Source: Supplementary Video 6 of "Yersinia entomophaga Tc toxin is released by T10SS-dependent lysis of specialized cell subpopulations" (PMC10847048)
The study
The authors ask how bacteria export large proteins that lack export signals, and study type 10 secretion systems (T10SS: holin, endolysin and spanins) in two insect-associated bacteria.

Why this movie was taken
To watch S. marcescens (type strain BS 303) after a stimulus meant to trigger its T10SS. The text links it to the Ara-ChiR strain, in which arabinose switches on ChiR, the regulator of the T10SS and chitin-degrading enzymes; the caption does not name the strain. Shaken aerobic cultures are left still, so that oxygen runs out. Single panel, greyscale, no fluorescent marker; apparently phase contrast on a glass slide (20x, per the methods). Scale bar 150 µm. The printed clock runs from 00:00:00:00 to 01:07:05:20; its format is not stated (perhaps h:min:s:frames, about 67 min). There are 299 frames. The arrow symbols at the top and bottom edges look like software overlays.

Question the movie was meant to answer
Does the appearance of the cells change during immobility-induced anaerobiosis, and if so, how, when and in how many cells?

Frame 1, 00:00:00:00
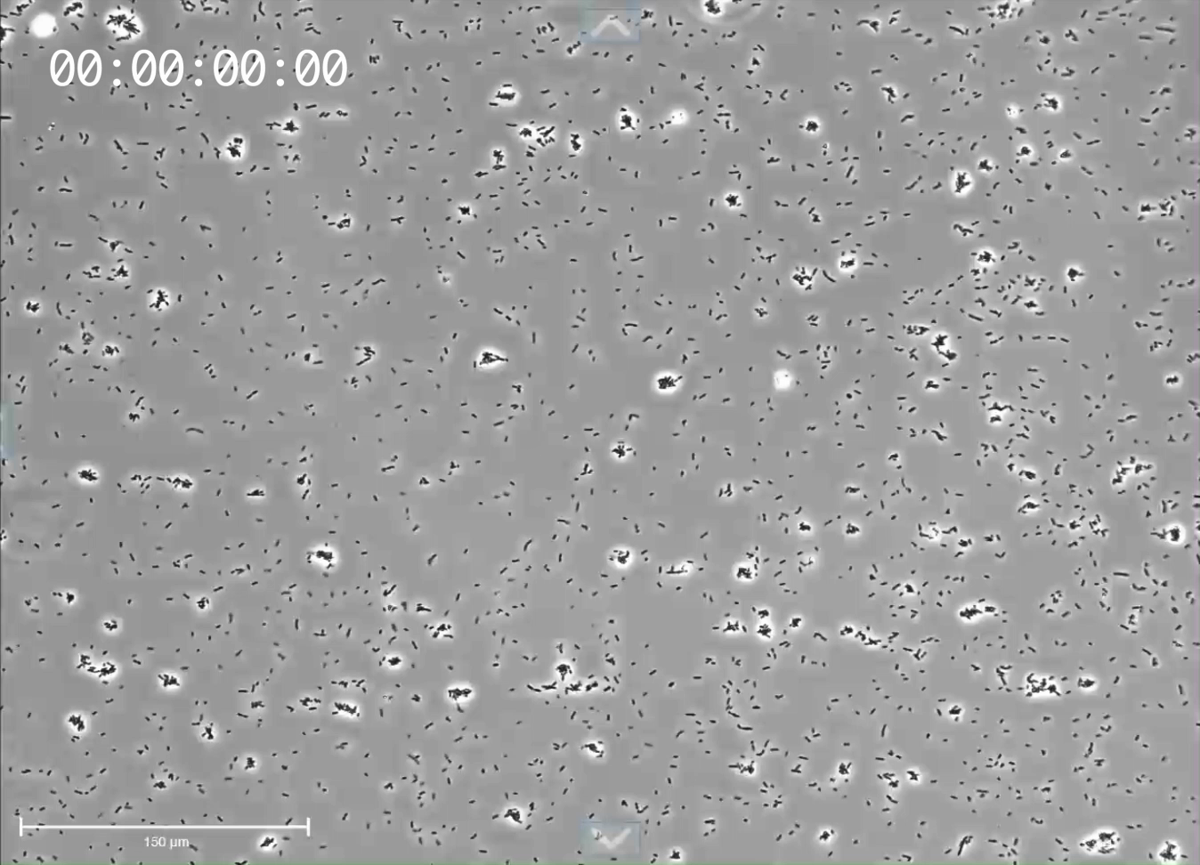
These are *Serratia marcescens* cells, Gram-negative rods whose cytoplasm is enclosed by an inner membrane, a thin peptidoglycan wall and an outer membrane. Their T10SS works by breaching these layers in turn: a holin opens the inner membrane, an endolysin cuts the peptidoglycan, and spanins disrupt the outer membrane. In *S. marcescens* this system is known to release chitinases. Normally only 1–14% of cells make the chitin-degrading enzymes, but overexpressing their regulator raises this above 60% (reviewed in PMC10109510), so an induced culture could contain many armed cells.

Here the trigger is stillness. Without shaking, respiring cells should use up oxygen faster than it diffuses in, probably weakening the proton motive force; the lambda phage holin is known to fire early after an energy poison or an abrupt shift from aerobic to anaerobic growth (PMC10865782). The movie tests whether cells respond, and whether all or only a few do.

For now the population looks intact. Nearly every cell is a phase-dark rod, roughly twice as long as wide, so its cytoplasm is still dense and its envelope presumably sealed. Most are single or paired short rods, some probably dividing, and others adhere in small clumps. Barely 1% of isolated cells look pale. The few bright round bodies, about 7–8 µm across, are too large for single swollen cells; what they are is unclear. A still image cannot show whether ChiR or the lysis proteins are already expressed.

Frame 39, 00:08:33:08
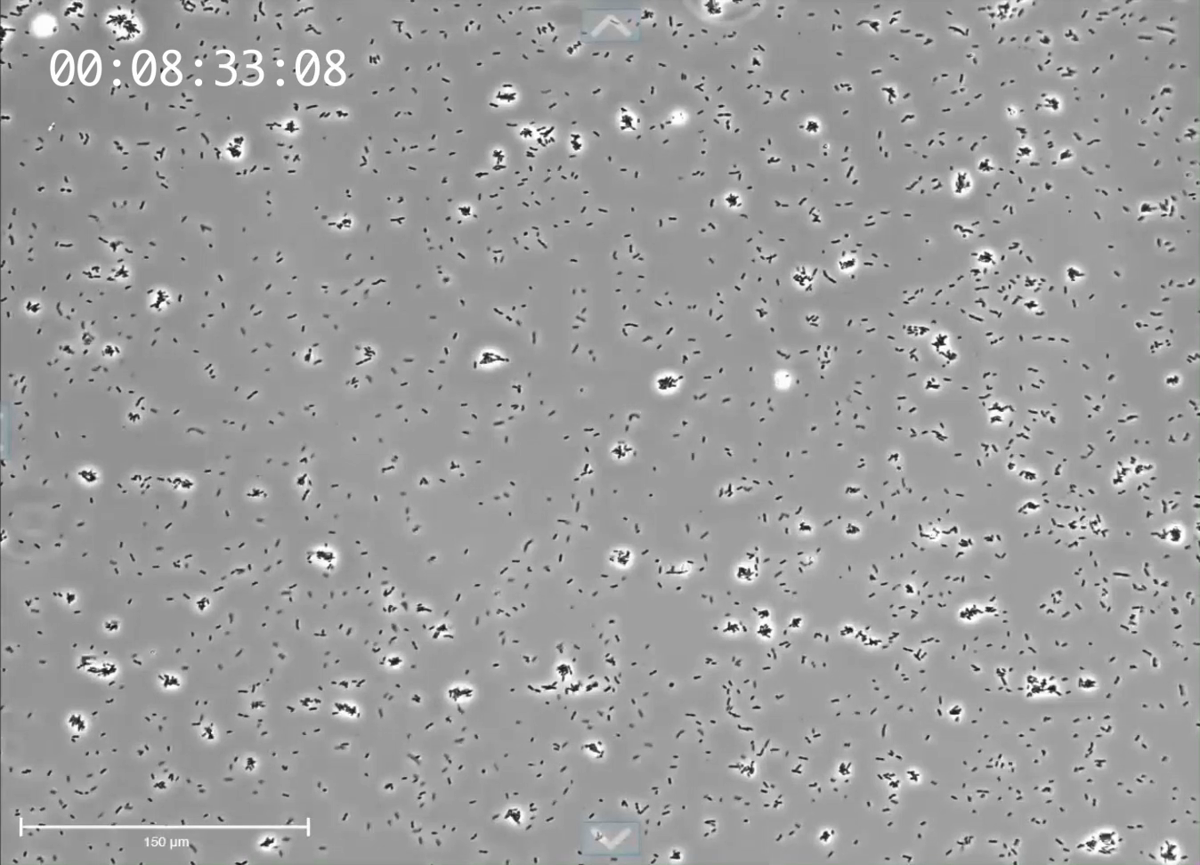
*S. marcescens* cells still hold a dense cytoplasm behind a sealed envelope, so there has been no population-wide lysis in the first eight and a half minutes of stillness, if the clock reads as minutes. Most rods and clumps keep their places and stay phase-dark, without rounding or swelling; a few loose rods wobble or drift away. The rest are probably stuck to the glass, which lets the same cells be followed.

Only a handful at most, among roughly 800 isolated rods, lose density where they sit. The first clear one fades at about 4 min while keeping its rod outline and leaves a pale body, as expected when an envelope leaks and protein escapes. Cells on one side of the field also grow slightly greyer together, but this is gradual and shared by neighbours, so it points to focus rather than to leakage.

The quiet majority may still have enough oxygen and membrane potential to keep any holin inactive, or may not have made the lysis proteins; this movie cannot distinguish these.

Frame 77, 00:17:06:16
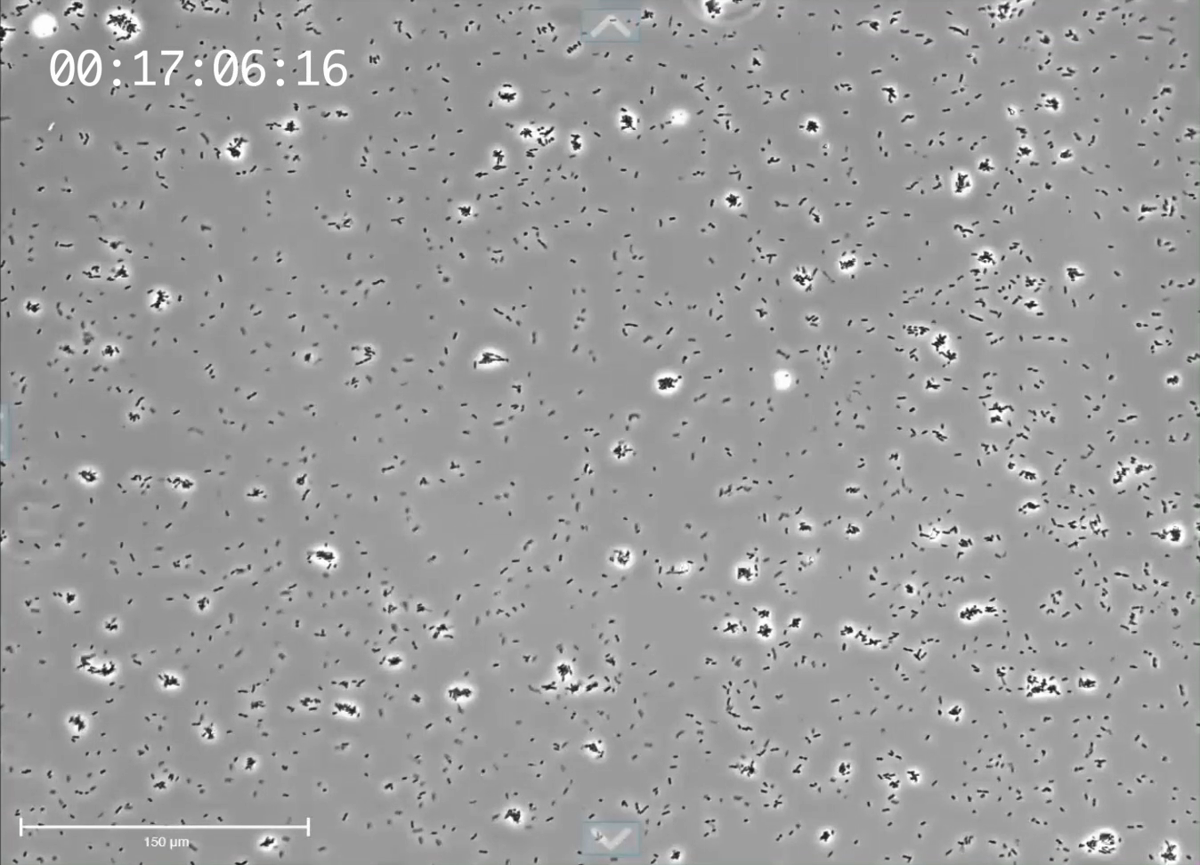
The first steady trickle of *S. marcescens* cells now loses its cytoplasm, one cell at a time, and each loss is abrupt. A rod stays dense for many minutes, then drops to a pale body in about half a minute and does not recover, while rods a few micrometres away stay dark. About 5% of the isolated cells do this in these eight or so minutes. So sharp a drop in a single cell fits an envelope opening, and neither focus nor slow starvation would produce it.

Most of these cells are still rods when they fade, some slightly shortened, and the pale body usually stays in place. This resembles phage lambda lysis, where contents escape suddenly and leave a less refractile ghost that keeps the rod shape (PMC10865782).

A second, different greying affects whole neighbourhoods together and slowly, mostly on one side of the field, and softens some small clumps. That is creeping defocus and should not be counted as leakage. The abrupt losses themselves occur on both sides.

Staggered timing would fit cells carrying different amounts of holin and endolysin, or reaching a membrane-potential threshold at different moments as oxygen falls. The movie measures none of these, so T10SS-driven lysis remains an inference. Most cells are still dense.

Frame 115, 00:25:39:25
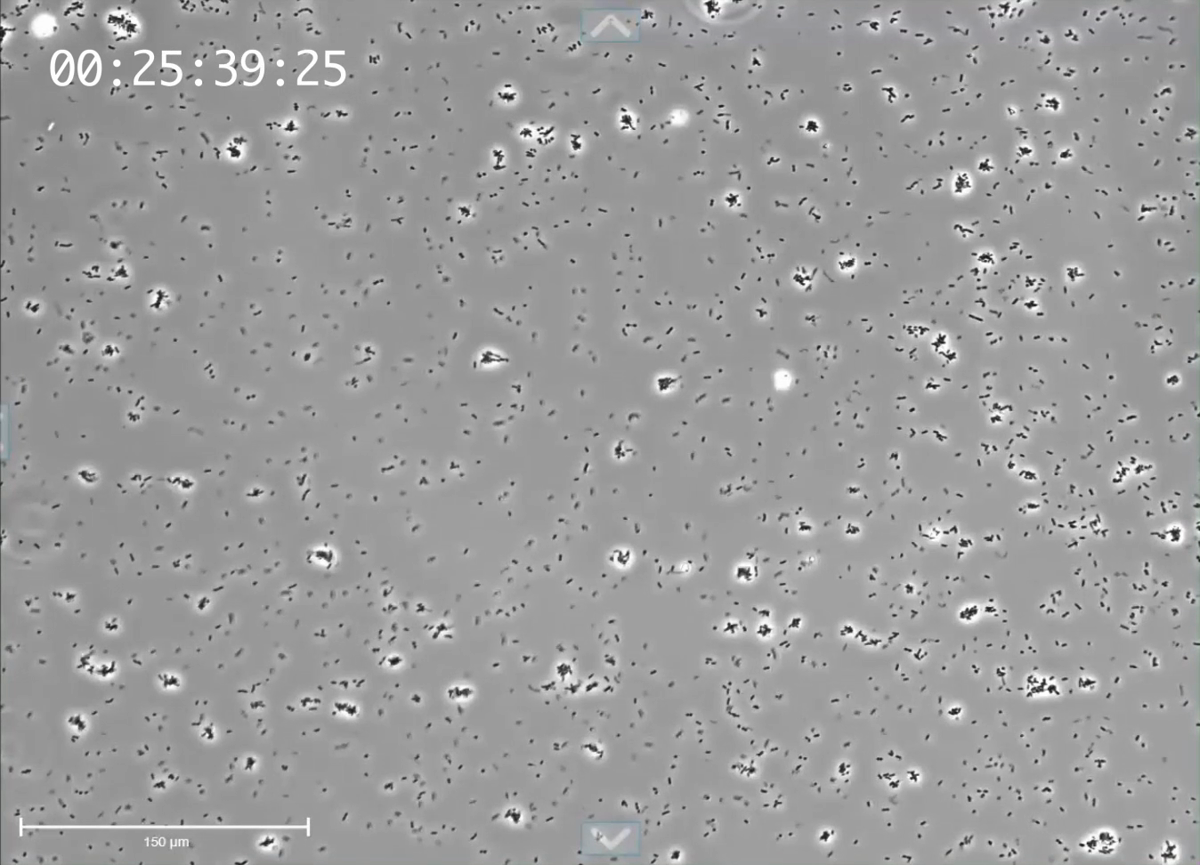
*S. marcescens* cells now lose their cytoplasm more than twice as often as before: about 12% of the isolated cells collapse abruptly in these eight or so minutes, still one by one and spread over the whole field. Each passes from dense to pale in about half a minute and leaves its ghost in place, which fits a breached envelope better than detachment.

A preceding step is now visible. Many rods that are about to fade first become shorter and stubbier while still fully dense, and about a quarter are nearly round just before they collapse; others fade straight from the rod shape. Some rod pairs also draw apart into two short bodies. Dense rounding would suggest that the peptidoglycan no longer holds the rod shape while the outer membrane still retains the contents. In phage lambda, cells lacking spanins become spheres once the wall is degraded and keep an intact outer membrane (PMC10865782). Shrinkage of the cytoplasm inside the envelope, or a rod tipping on end, could look similar.

One side of the field also keeps softening gradually. That is defocus, and the abrupt losses are about as common on the sharper side. Most cells remain dense, either not yet triggered or lacking the lysis proteins.

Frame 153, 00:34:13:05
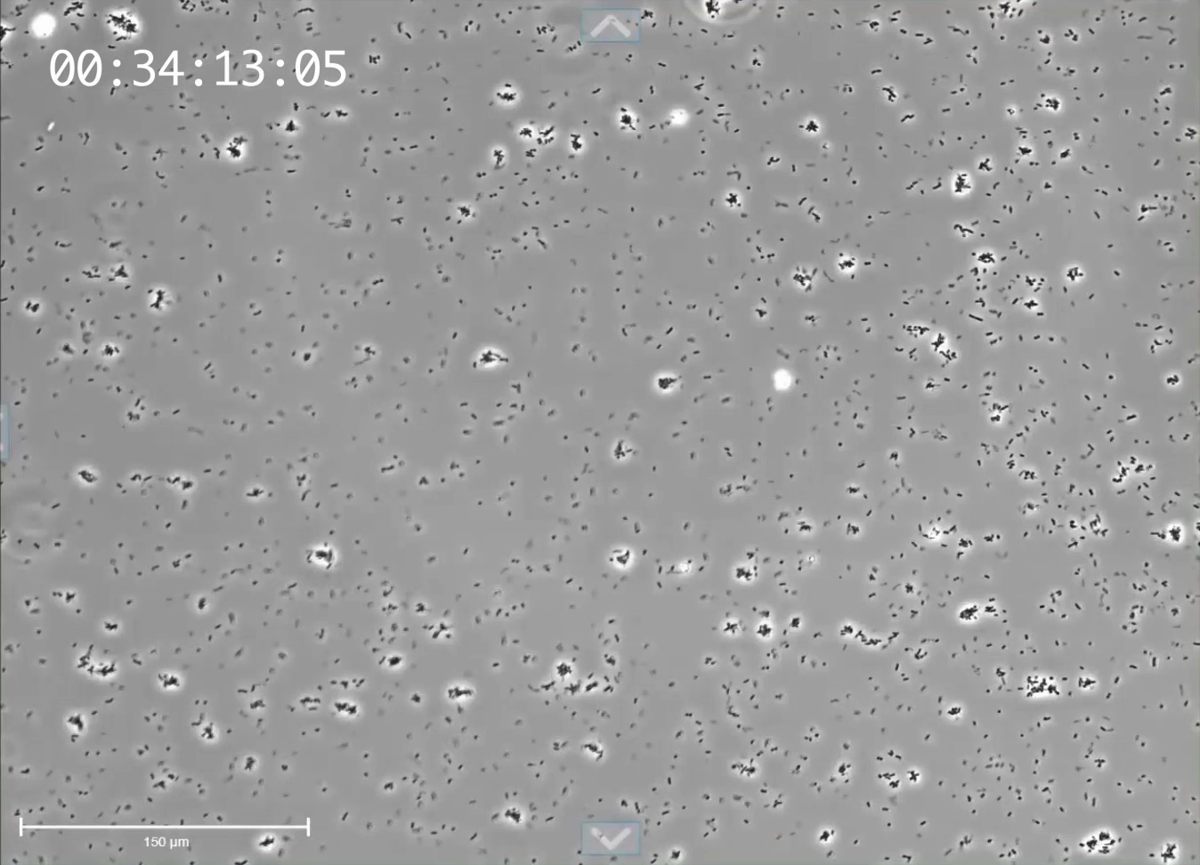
*S. marcescens* cells keep collapsing at about the fastest pace so far: another 12–13% of the isolated cells go abruptly from dense to pale in these eight or so minutes. The losses are spread almost evenly across the field. The side that had looked darker had been losing cells at nearly the same rate already, so this is not a front arriving late; it had simply stayed sharper. Slow defocus, still strongest on the other side, now greys many intact cells there as well, so greyness alone overstates the number lysed. Counting only abrupt losses, about 30% of isolated cells have opened so far.

Shortening before collapse is now common. On the sharper side about half of the cells that fade are nearly round and still dense just beforehand, although they began as rods. This order would fit an endolysin cutting the wall first and the outer membrane giving way later, possibly through spanins, but no lysis protein is imaged.

Near-simultaneous activity everywhere, yet with each cell keeping its own moment, argues against a strong oxygen gradient across this field and suits cell-to-cell differences in lysis proteins or membrane potential. The pale bodies mostly stay attached, so the breach releases contents without dispersing the cell body. Many rods, including members of several large clumps, remain dense.

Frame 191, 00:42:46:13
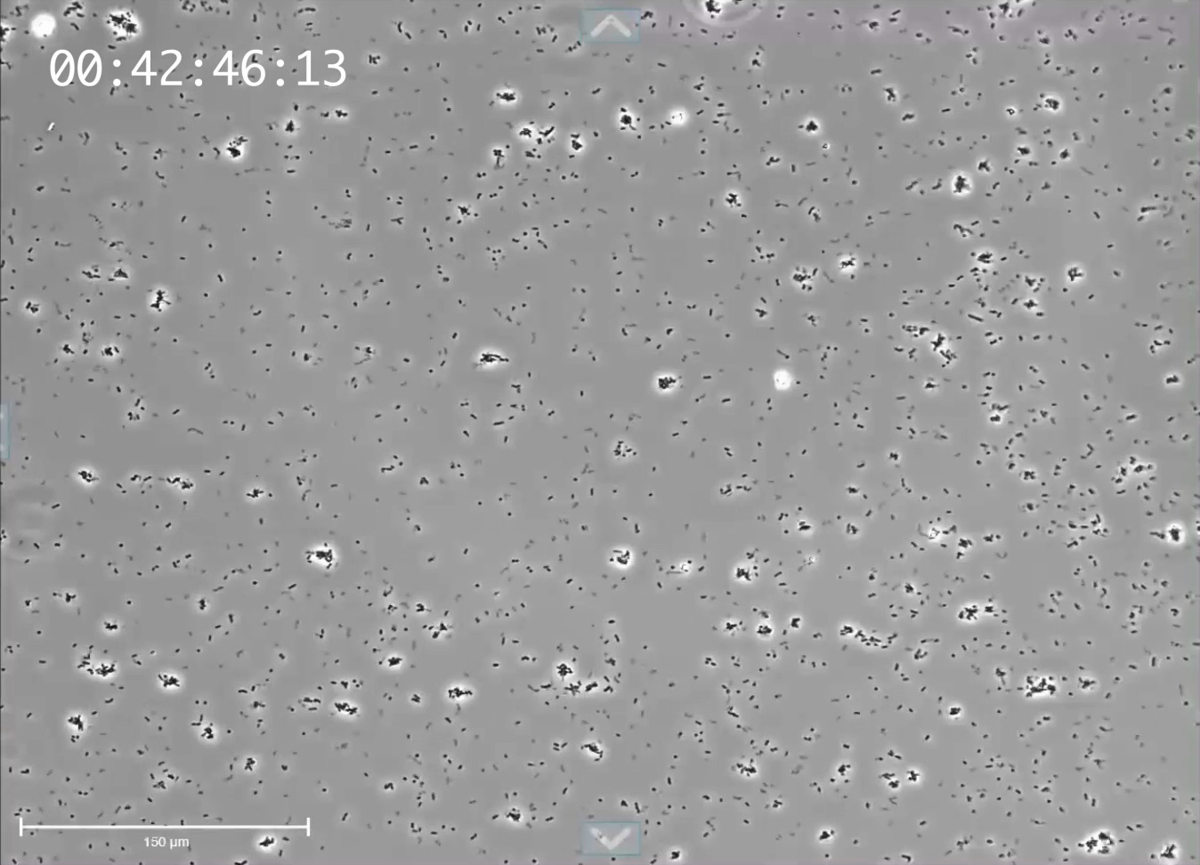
*S. marcescens* cells go on losing their cytoplasm one by one, with no burst and no clear slowing: about 9% of isolated cells collapse abruptly in the first seven minutes of this interval, close to the previous rate. They are harder to see because the image softens steadily.

Near 42.5 min the focus is reset between two frames, and intact cells turn dark and crisp together. Breached cells could not refill with protein in seconds, so the grey ones that recover were intact and only blurred. Cells that stay pale beside sharp, dark neighbours are the true ghosts, about 40% of isolated cells. That matches the running count of abrupt losses, so the response involves a large fraction of the population, though smaller than the blurred image implied.

The sharper view also shows what the dense cells have become. Many that began as rods are now short or round, while the ghosts are often thin, bent or angular, like emptied envelopes. A population containing dense rods, dense round bodies and pale remnants fits lysis in stages, with the wall weakened before the contents escape. Stillness could cause this through holin firing, but T10SS involvement remains inferred.

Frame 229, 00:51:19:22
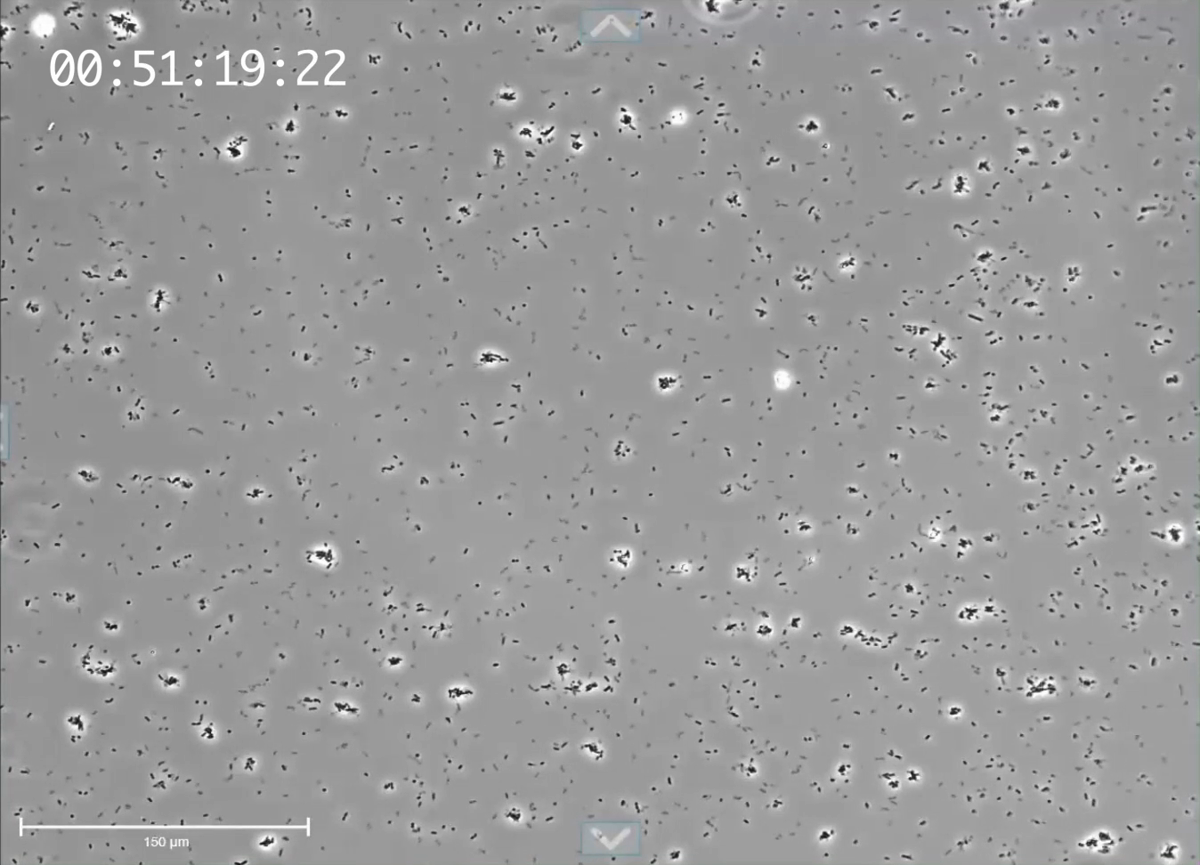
*S. marcescens* cells keep lysing one at a time, now in good focus, so the sequence within single cells is clear. About 10% of isolated cells collapse in these eight or so minutes, and pale cells reach about half of the isolated population. About half of those that fade are dense and nearly round beforehand; within about half a minute each drops to a pale body, often longer or more angular than the dense dot it came from. Others fade directly as rods. A taut, rounded cell losing its contents and collapsing onto the glass would explain the first course; a rod standing on end and then falling flat is less likely but not excluded.

Most ghosts remain where they were, so the cell opens without breaking up completely. Clumps lose single members too: one member pales and the halo shrinks, while its neighbours stay dark.

If rounding marks a weakened wall, the time a cell waits as a dense round body may reflect how long the outer membrane holds before it gives way, perhaps through spanins. Many rods and large clumps remain dense, perhaps because they carry less holin or keep enough membrane potential. Neither is measured here, and T10SS involvement remains an inference.

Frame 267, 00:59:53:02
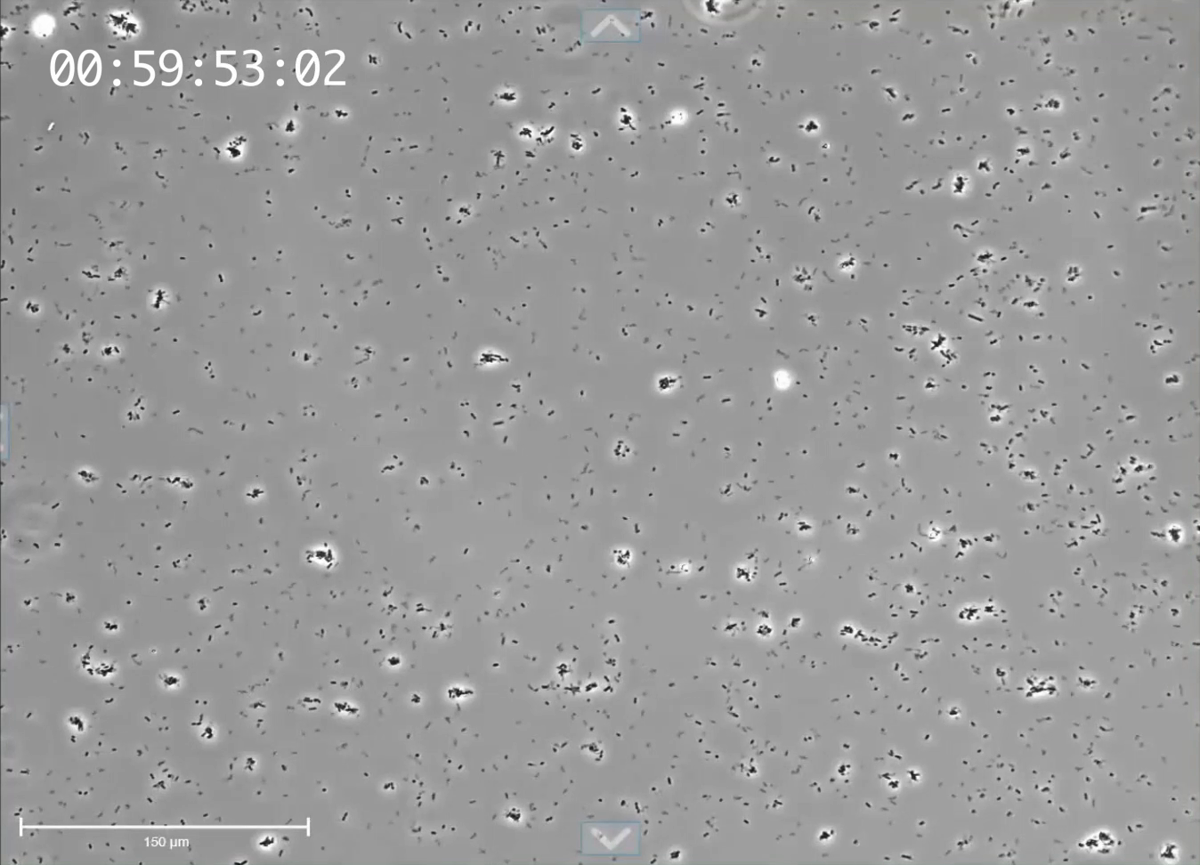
Lysis of *S. marcescens* cells continues but slows: about 6% of isolated cells collapse in these eight or so minutes, roughly half the earlier peak rate, and there is no late wave. Each event is still abrupt, taking about half a minute, and leaves a pale body in place, while adjacent rods and most compact clumps stay dark. Ghosts do not regain density.

Over 40% of the cells that fade are nearly round and still dense shortly before. By contrast, cells that stay dense have mostly kept their rod proportions. Rounding therefore goes with commitment to lysis rather than being a general effect of stillness, although some round cells remain dense.

After about an hour, if the clock reads as minutes, somewhat over half of the isolated cells have opened. A falling rate while many intact cells remain suggests that the susceptible group is running out. If oxygen is by now low throughout, which is not measured, differing amounts of lysis proteins would explain this mixture well. Slow cell death unrelated to the T10SS fits the sudden individual collapses less well, but the movie cannot exclude other causes of lysis.

